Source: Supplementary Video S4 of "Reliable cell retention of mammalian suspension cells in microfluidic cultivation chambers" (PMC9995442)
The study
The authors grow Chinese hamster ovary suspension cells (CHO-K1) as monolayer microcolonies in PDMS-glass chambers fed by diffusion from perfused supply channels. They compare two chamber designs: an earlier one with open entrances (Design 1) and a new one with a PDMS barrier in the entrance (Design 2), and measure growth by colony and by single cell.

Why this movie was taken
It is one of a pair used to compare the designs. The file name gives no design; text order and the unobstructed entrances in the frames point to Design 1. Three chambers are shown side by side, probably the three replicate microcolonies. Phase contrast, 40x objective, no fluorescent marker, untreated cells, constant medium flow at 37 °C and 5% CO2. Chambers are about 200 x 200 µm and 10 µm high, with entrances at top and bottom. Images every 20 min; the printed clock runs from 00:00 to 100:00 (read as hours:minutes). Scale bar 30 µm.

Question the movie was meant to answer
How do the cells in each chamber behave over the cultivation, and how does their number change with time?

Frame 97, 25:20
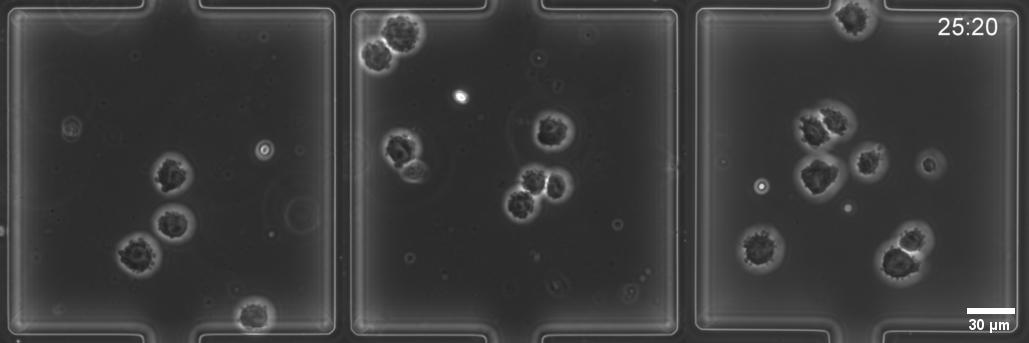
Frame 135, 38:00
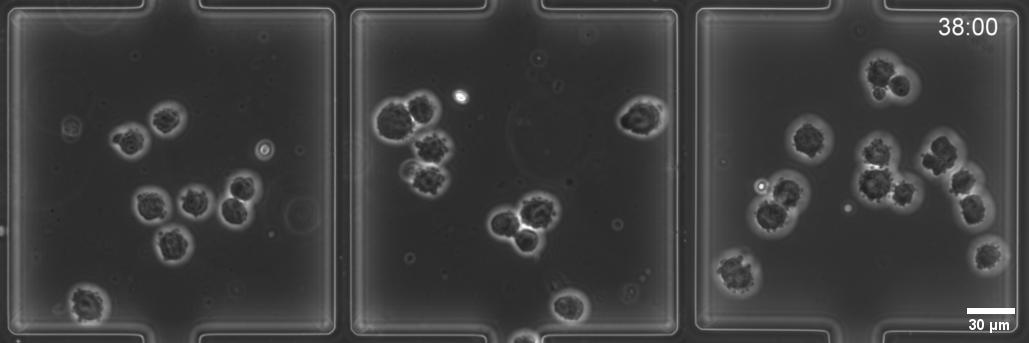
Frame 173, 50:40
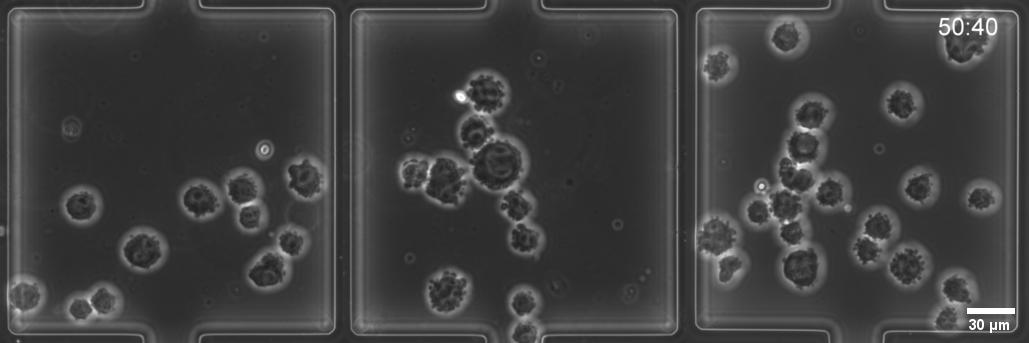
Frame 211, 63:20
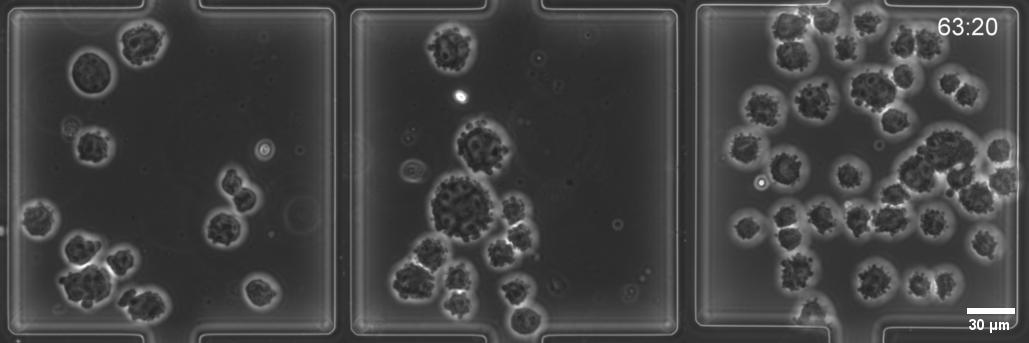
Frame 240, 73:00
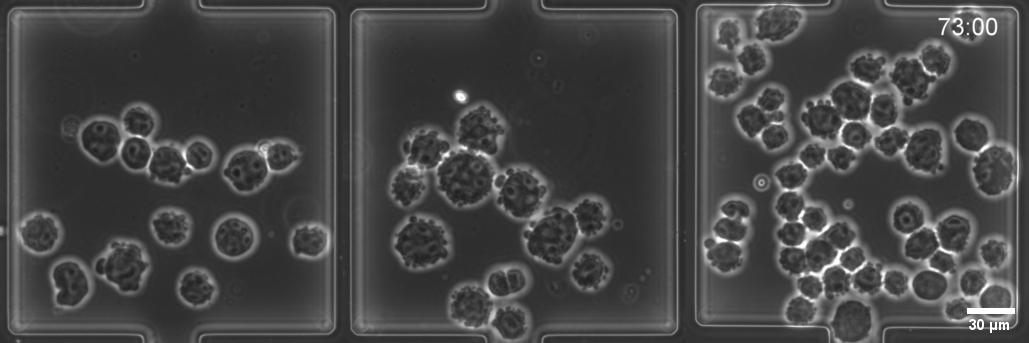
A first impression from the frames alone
A lineage with failed cytokinesis becomes giant but keeps a near-normal mitotic interval. Seen: daughters apparently re-fuse at 22:40. The large cell then becomes smooth near 36:40, 51:20, 66:20, 83:00 and 99:00, about 15-17 h apart, while its diameter rises to 30-45 µm. At 52:00 it leaves the smooth state undivided; later it divides into large products. Established: failed cytokinesis can give binucleate or polyploid cells, and many non-transformed cells then arrest through p53; CHO-K1 is known to have a defective p53 response. Inference: cell-cycle timing here does not track absolute size, so size is inherited and accumulates with each skipped cytokinesis. A label-free series over about five mitoses of one lineage is unusual, and it means single-cell cycle times and colony counts measure different things.

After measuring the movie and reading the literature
One giant hamster cell lineage kept dividing
In a shallow chamber, one hamster cell that failed to split gave rise to cells about twice as wide as normal; five of the six completed intervals between their divisions were about 15-17 hours, within the range of normal cells, and one was 23 hours.

Two results cut against the claim. In the one lineage followed, 1 of 6 completed intervals was 23.0 h, and only 2 of 7 mitoses ended without division. DNA content was not tested and cannot be here.

What is seen: a cell of normal mitotic width (20-21 um; ordinary cells 21 um) turns smooth at 20:40, the look neighbours take just before dividing. At 21:20 it has three lobes, at 21:40-22:20 two unequal products, and at 22:40 it is one cell again. Followed forward, it or its largest traced product turns smooth at 36:40, 51:20, 66:20, 83:00 and 99:00. These intervals are 16.0, 14.7, 15.0, 16.7 and about 16 h. Ordinary cells I could follow took about 15-21 h (n = 4, left chamber) and 17 h (n = 1, middle chamber); the paper's means are 16-17 h. Diameter at mitosis climbs to about 29, 32, 42, 43 and 45 um.

The first reader's times are right, but the story needs narrowing. The cell divided unequally at 37:40, failed only at 52:00, and split at 67:40 and later. The sister born at 67:40 re-entered mitosis only at 89:20, although it began at nearly the same size as the faster one (26.3 and 27.4 um). So near-normal timing holds for one branch, and independence from size is not shown. Projected area rose about 2.0-2.4 fold per interval on that branch and 2.8 fold in the slow sister, with roughly 20% error.

The best explanation is regression of cytokinesis, probably after a multipolar mitosis, with continued cycling. Polyploidy, p53 and confinement are inferences. Fusion of neighbours is unlikely because local cells are conserved, but contacts at f91-93 and crowding at f273-317 leave some risk of a swapped identity. The chamber is about 10 um high, and confined HeLa cells are already known to divide in three, divide unequally and re-fuse (PMC3382600). Repeated cycling in suspension without finished cytokinesis is also known (PMC3741384).

Giants appear in all three chambers of S5, but no interval series was tracked there. They cannot be the main reason for the paper's gap between colony and single-cell growth, since it nearly vanishes in that design. The text, Figs 3 and 4, Table 2 and supplement legends neither mention nor plot these cells.

What remains new is small: one label-free CHO-K1 lineage, six intervals, one of them discordant. Tracking every giant in S4 and S5, with a DNA label in a repeat, would decide it.

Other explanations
1. Fusion of unrelated neighbours builds the giants: about 8%. For: frequent contacts. Against: the three local cells are conserved over f83-101, no neighbour disappears at M2, and diameter rises gradually.
2. An identity swap at one or more links: about 15%, mainly f91-93 and f273-317. Against: the giant is the clear largest cell through f94-224. If the last stretch is wrong, only the fifth interval is lost.
3. Branch selection: partly true. The quoted series is the regular branch; the sister took 23.0 h.
4. The smooth state is not mitosis: about 3%. Against: ordinary cells turn smooth just before dividing, e.g. f110-112. M2 has no visible furrow, so its mitotic nature rests on this look alone.
5. Flattening inflates projected diameter: true for all cells in the chamber, but cannot explain the difference from neighbours of the same height.
6. The cell was already abnormal before M0 (three lobes suggest extra spindle poles): about 40%, compatible with the main explanation.

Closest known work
Nearest: PMC3382600 (opened at passages). HeLa cells in 3-7 um confinement show three- to five-daughter mitoses, unequal daughters, delayed mitosis, sequential multi-daughter divisions, and daughters that re-fuse before the next cycle. Same: shallow perfused device and the same abnormal events. Differs: HeLa, stronger squeeze, fibronectin-coated device; the passages read contain no size and interval series over several cycles.
PMC3741384 (opened at passages): cells with a defective G1 checkpoint pass several cycles in suspension with unfinished cytokinesis. Differs: GD25 cells, not CHO, no giant-size series in the passages read.
PMC554097 (opened at passages): tetraploidy, larger size or failed cytokinesis does not itself arrest primary human fibroblasts in G1.
PMC11090133 (abstract opening only): late cytokinetic regression with normal mitotic timings in human hepatocytes.
PMC9957731 and PMC5177773 (abstract openings only): label-based tracking of polyploid giant cancer cells.
PMC8554123 (opened at passages): earlier CHO-K1 work from a similar device; giants not mentioned in the matched passages.
Left as new: one label-free CHO-K1 lineage with sizes and six intervals.

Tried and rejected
Repeated frames: only the title card. Smoothness as focus or swelling: rejected by ordinary cells that turn smooth and divide. Fusion of the giant with the adjacent lobed cell at 50:00-51:20: rejected, the lobed cell is separate at f175. Skipped cytokinesis at every cycle: rejected, 5 of 7 mitoses divide. Giants only in Design 1: rejected, also in S5. Giants as a main cause of the colony/single-cell growth gap: not supported by Table 2. Exact area doubling per cycle: not established, with about 20% area error and 2.8 fold in D2.

